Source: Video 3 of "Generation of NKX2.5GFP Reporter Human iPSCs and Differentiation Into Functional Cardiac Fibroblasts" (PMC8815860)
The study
The authors use CRISPR-Cas9 to place a 2A-GFP sequence just after the coding sequence of the cardiac gene NKX2.5 in a human induced pluripotent stem cell line (CBiPS5). They differentiate the cells towards cardiac lineages by switching WNT signalling on (CHIR99021) and then off (IWP4), and separately into cardiac fibroblasts.

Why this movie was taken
The file has no descriptive caption. By number it would be the calcium recording of sorted cell derivatives at day 30, loaded with the dye Fura-2. However, the single green, large-format image fits better with the live fluorescence microscopy of reporter Clone 31 at about day 17 of differentiation, where green is GFP made from the NKX2.5 locus. Which of the two it is remains unsure. There is one panel, with no labels, clock or scale bar in the frames shown; frame interval and scale are not known. The dark rounded areas are not identified by the paper.

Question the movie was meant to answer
What does the green signal look like across the differentiated culture, and does the signal or the culture change over time?

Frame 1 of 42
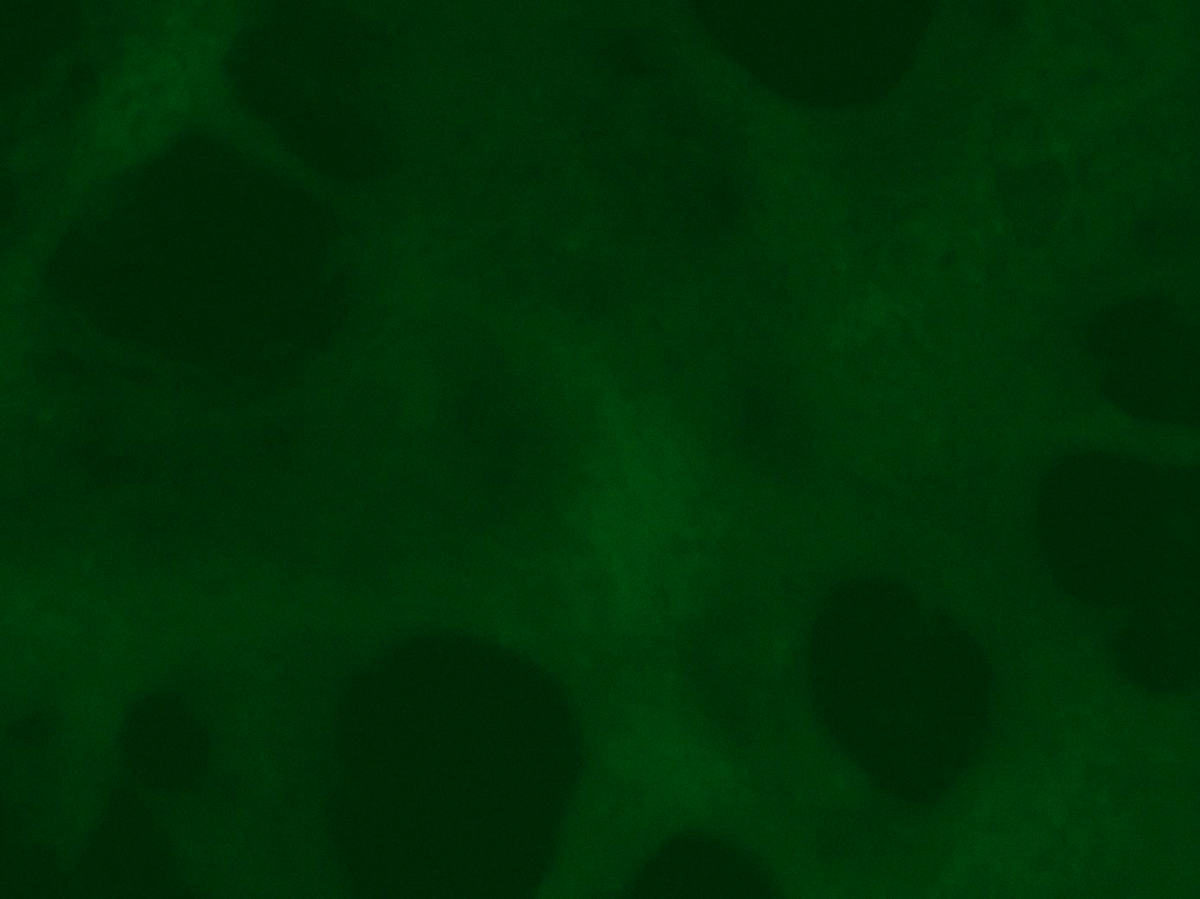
The culture is a connected sheet of cells derived from human iPS cells, probably a mixed population of cardiac progenitors, cardiomyocytes and non-cardiac neighbours. In this protocol a pulse of WNT signalling pushes pluripotent cells toward mesoderm, and blocking WNT afterwards lets part of that mesoderm become cardiac and switch on NKX2.5. In the edited line, the 2A sequence makes the ribosome release NKX2.5 and GFP as separate proteins from one transcript: the transcription factor goes to the nucleus, while free GFP fills the cell. The signal is most likely this reporter, because the paper also includes a transmitted-light recording of the same field, and its flashing, calcium-like recording is a different field. It then marks cells that have activated the locus, not calcium, and should change little over seconds.

At the start, signal is weak and diffuse through the sheet, stronger in bands between rounded dark areas. The central band is also optically dense in transmitted light, so it is probably thicker tissue, richer in expressing cells, or both. The companion view shows most sharp-edged dark areas to be bare floor with scattered debris. The large left one instead holds clumps of rounded cells with almost no signal. Single cells are hard to resolve, as expected from blur in thick tissue. One frame cannot show beating; rhythmic movement of the bands or gap edges would reveal contraction.

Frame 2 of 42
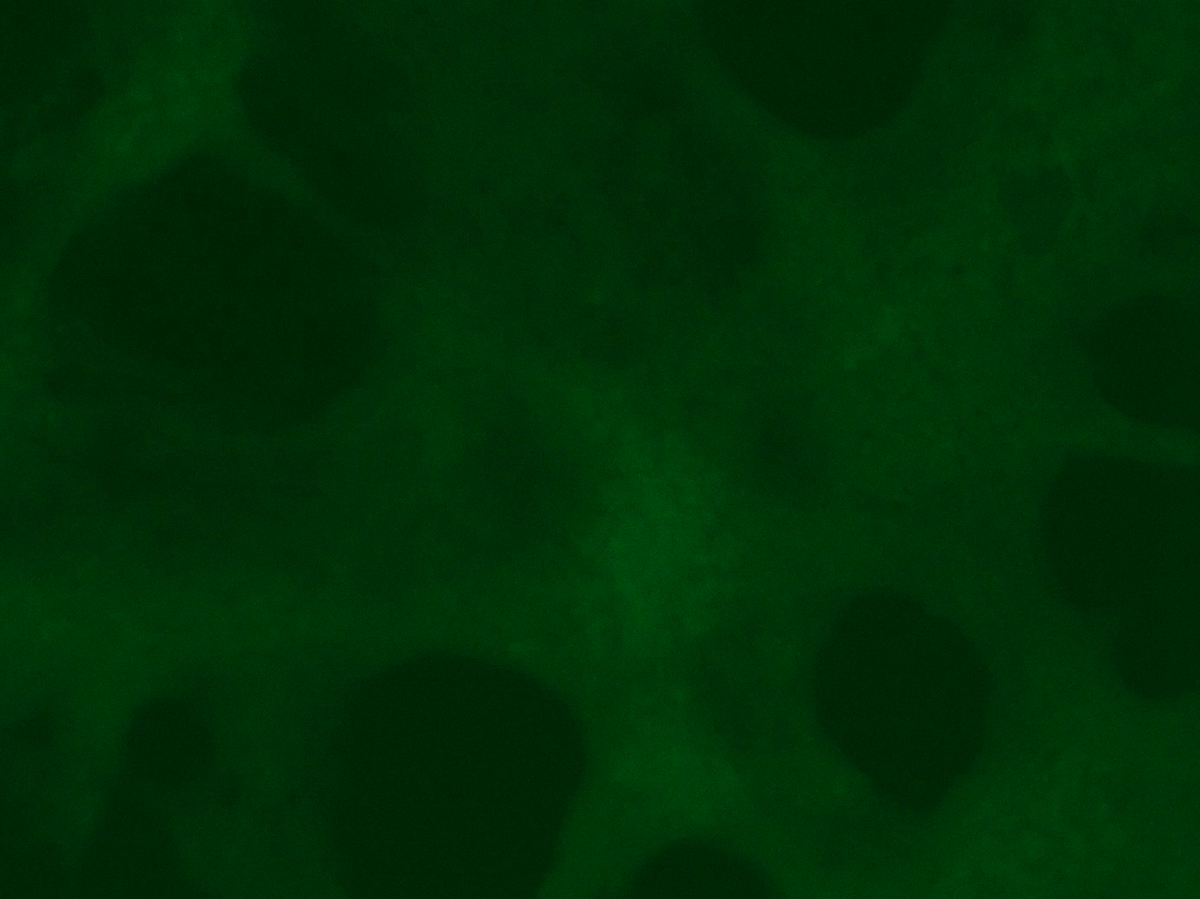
The sheet deforms as a connected tissue, most likely because cardiomyocytes in it are contracting and pulling on their neighbours. Tissue in the upper and central parts shifts down and to the right, carrying the edges of the upper gaps and the central signal-rich band with it. The tissue bordering the right-hand gap moves only about a quarter as far, and the far edge of the lower-right gap hardly at all. Stage drift would shift everything equally, so this uneven movement points to force within the sheet. The large left gap widens as its inner edge moves further than its outer one, and the lower-right gap shortens by about 6%: some regions are stretched while others are compressed.

Underneath, actomyosin shortening in cardiomyocytes is probably passed on through cell junctions and matrix. The pull could also originate outside the field, and one displacement does not establish a rhythm. Signal moves with the tissue; a slight dimming affects the empty gaps as much as most tissue, so it is probably falling background. That fits stable GFP better than a calcium transient.

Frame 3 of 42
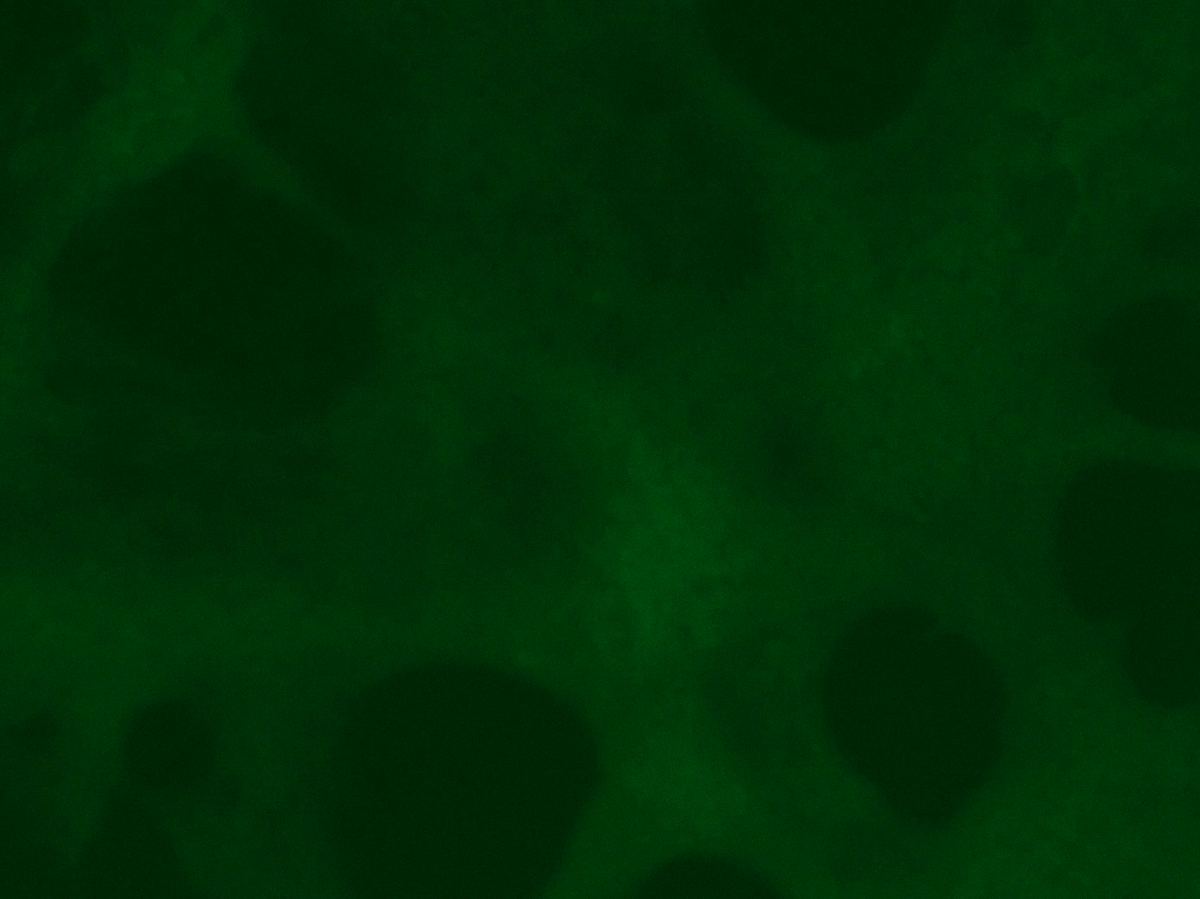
The pull now reaches a different part of the sheet, as expected if neighbouring regions of cardiomyocytes shorten in sequence. Tissue around the right-hand and lowest gaps, which had lagged before, makes most of its shift right and down, while upper tissue and the inner edge of the large left gap have nearly stopped. The broad lower gap widens as its right edge moves and its left edge stays almost in place. Both ends of the lower-right gap travel together, so it is carried along still shortened; the compression there persists.

In cardiac tissue, action potentials spread through gap junctions and trigger calcium release and actomyosin shortening region by region, which could produce this order. However, in other human iPS-derived sheets the order of contraction did not always follow that of excitation [PMC7511828]. Alternatively, a pull from beyond the lower right could be spreading through a soft sheet, or the upper tissue could have reached its limit first. The tissue has not yet returned to its starting position, so a full beat is not shown. Signal still travels with the tissue without a clear rise, so nothing here resembles a calcium wave.

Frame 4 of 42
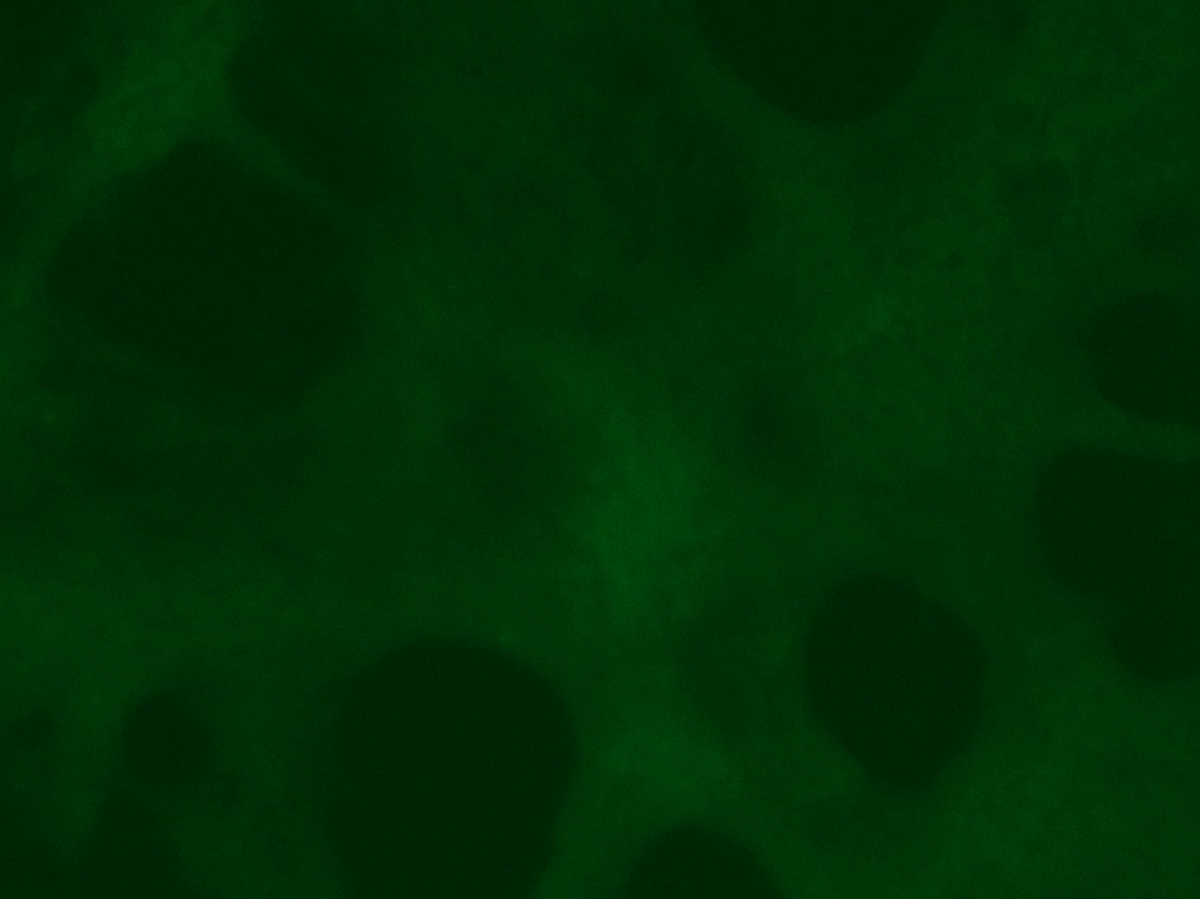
The sheet recoils, as expected when contracting cardiomyocytes relax and the stretched tissue springs back, but not evenly. Nearly all the central and right-hand tissue moves up and to the left, reversing the earlier pull. The upper tissue and the inner edge of the large left gap come only about halfway or a little further back. The central band and the near edge of the lower-right gap return almost completely, and that gap's far edge overshoots its starting position by nearly as much as it had been pulled out. The gap therefore stays shortened. The broad lower gap narrows from its right side, while the outer left edges of both it and the large left gap barely move. The left side is probably better anchored, and this unevenness again argues against stage drift.

In cardiomyocytes, relaxation follows calcium removal by SERCA and the sodium-calcium exchanger, which lets cross-bridges detach; titin and matrix then supply elastic recoil. The overshoot could be elastic, or the tissue between could already be shortening again and drawing both sides together. This out-and-back movement strengthens the case for a beat, but only repetition would show rhythm. Signal moves with the tissue without a clear sheet-wide fall, which again favours stable GFP over a calcium readout.

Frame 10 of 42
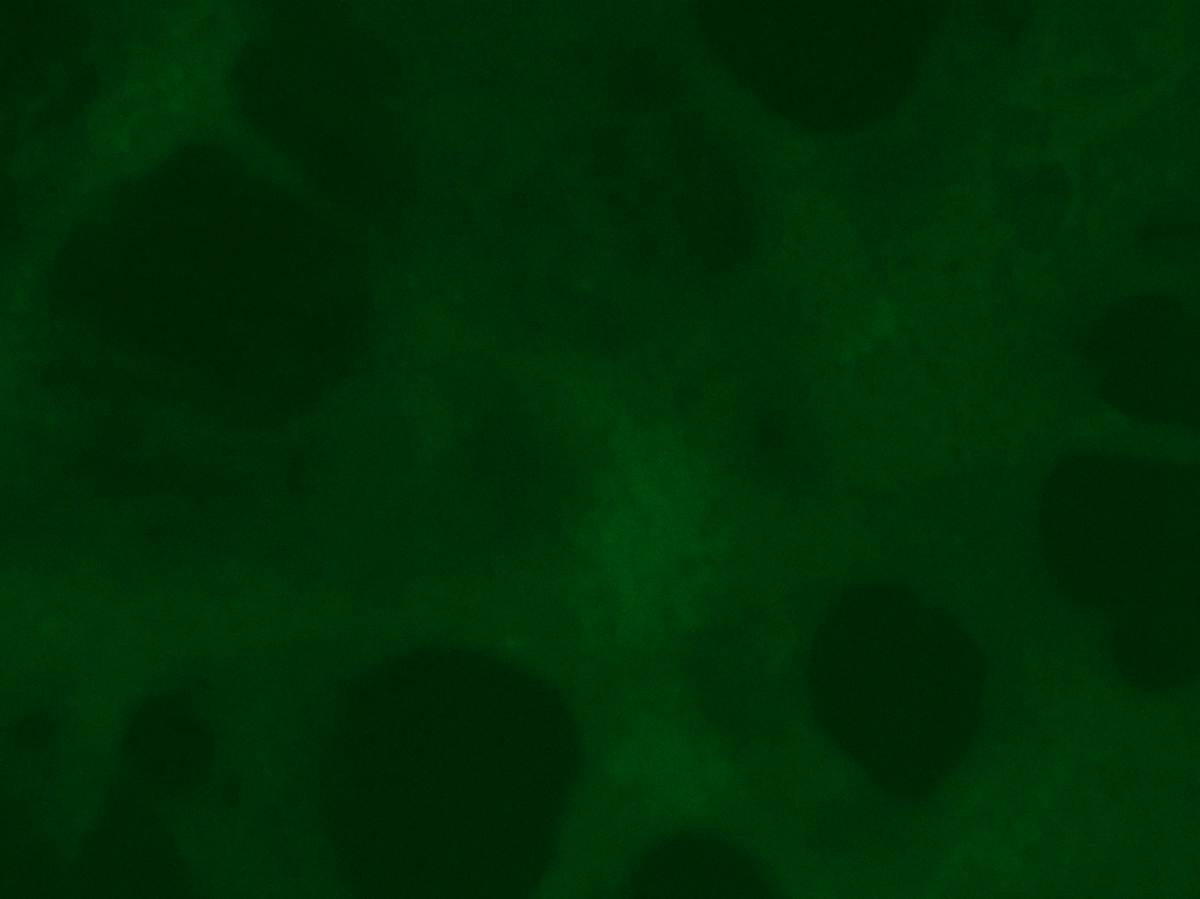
The sheet is beating repeatedly, most likely because cardiomyocytes within it contract and relax as a coupled tissue. Two more pulls carry the gap edges and signal-rich central band down and right, each followed by recoil over about two frame intervals, so beats come a little under three frames apart as sampled. This repeat supplies the rhythm that earlier notes lacked, although such sparse sampling leaves the beat rate and true waveform uncertain.

Recoil is uneven: tissue around the lower-right gap and the right edge of the broad lower gap are back at or beyond their starting positions, while upper tissue and the inner edge of the large left gap remain more than half displaced. Together with the staggered outward pull, this fits regions working out of step, as delayed activation across the sheet would produce, though differences in stiffness or anchorage could also do so. The upper tissue may also already be moving out again.

Between beats, the gaps keep their basic outlines and the signal its distribution, so neither tissue remodelling nor reporter change is evident. The absence of a beat-linked flash further favours stable GFP over a calcium readout.

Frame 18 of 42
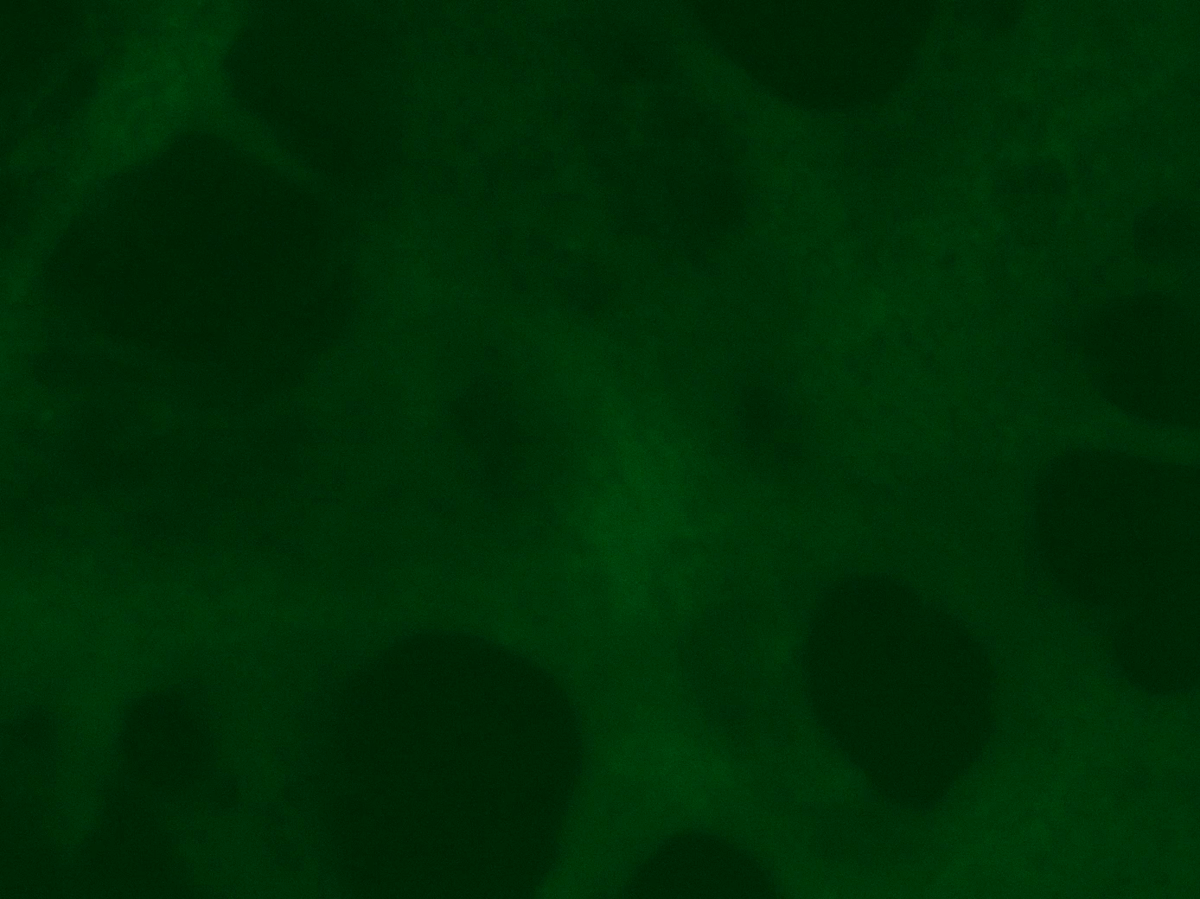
The sheet keeps beating with the same regional order, which points to a stable contraction pattern rather than disorganised twitching. In the latest beat, upper and central tissue pulls down and right first; tissue around the lower-right gap follows one interval later, when that gap is at its shortest. Both regions then recoil together to nearly their pre-beat layout, and the gap lengthens by about a tenth as they do. The same order appeared in the first beat, so excitation may start at a consistent pacemaker site and spread through gap junctions. Fixed differences in stiffness could also stagger the motion, and sparse sampling could distort the order.

The gap shortens during the pull and lengthens with recoil, so tissue across it is drawn together during contraction, as cells shortening around it would do.

Elastic return without lasting displacement suggests that junctions and matrix withstand the load. The gaps persist and signal distribution is unchanged apart from motion, with no flash during the pull. This again fits stable GFP better than calcium reporting.

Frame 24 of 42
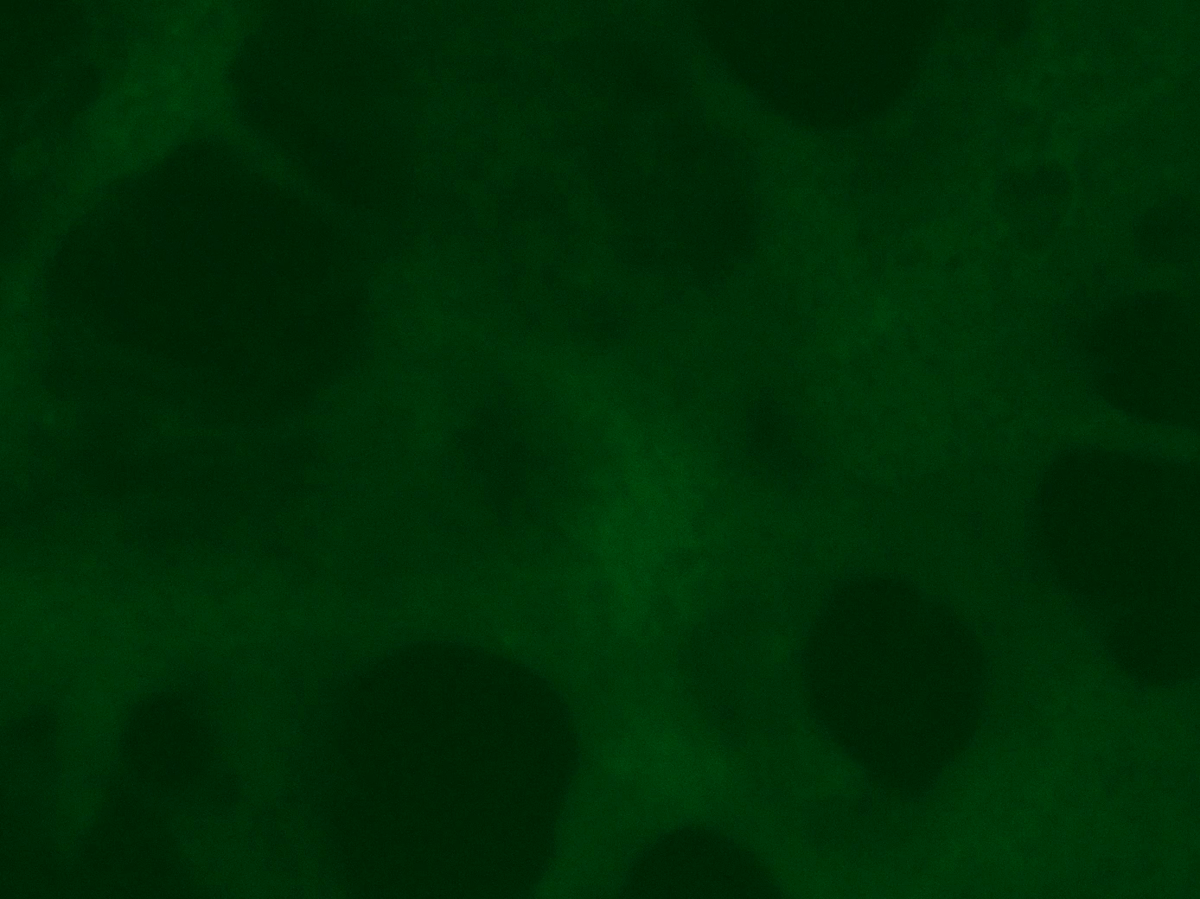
The sheet keeps its beat and its regional order, so the cardiomyocytes are probably still coupled in the same pattern, with no sign of failing contraction. In the latest beat, the pull again carries upper and central tissue down and right, but recoil is staggered: the inner edge of the large left gap starts back while tissue around the lower-right gap is still moving right, and that tissue returns an interval later, past its resting position. The two regions therefore need not recoil together. Cells excited first would also relax first, so the lag fits a travelling activation, although regional stiffness could also produce it.

The lower-right gap ends about 8% shorter than in the most relaxed state so far, with its far edge drawn inward and the upper tissue still about half displaced. The first recoil showed the same combination, so this is probably a different beat phase, not remodelling.

The gaps persist and the signal pattern moves with the tissue without a distinct flash, still favouring stable GFP over a calcium readout.

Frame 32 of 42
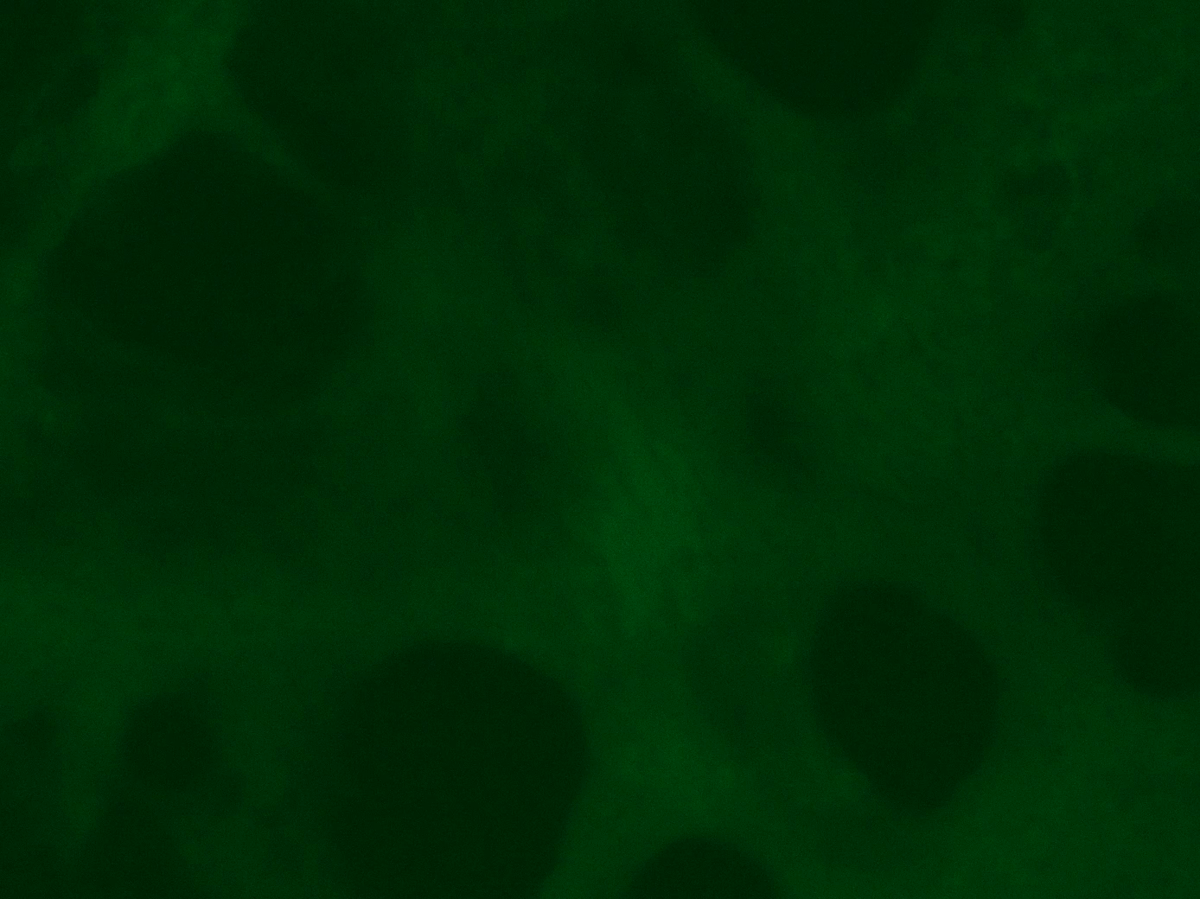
The sheet still beats without lasting change, so its cardiomyocytes keep contracting and relaxing without detectable fatigue. The lower-right gap has regained its length and the upper tissue has come most of the way back, further than just before this beat; this supports the earlier view that its shortened state was a beat phase rather than remodelling.

In this beat, upper tissue starts down and right while the far edge of the lower-right gap moves up and left, compressing the gap. The whole region then shifts down and right before recoiling within one interval. Such opposing motion is hard to explain by one distant pull; it suggests actively shortening cells between these regions, though residual recoil or sparse sampling could contribute.

Fine streaks in the signal-rich central band probably reflect aligned cells or bundles, which would direct the force; they are too blurred to call sarcomeres. Signal distribution is otherwise stable, with no beat-locked flash, still favouring GFP.

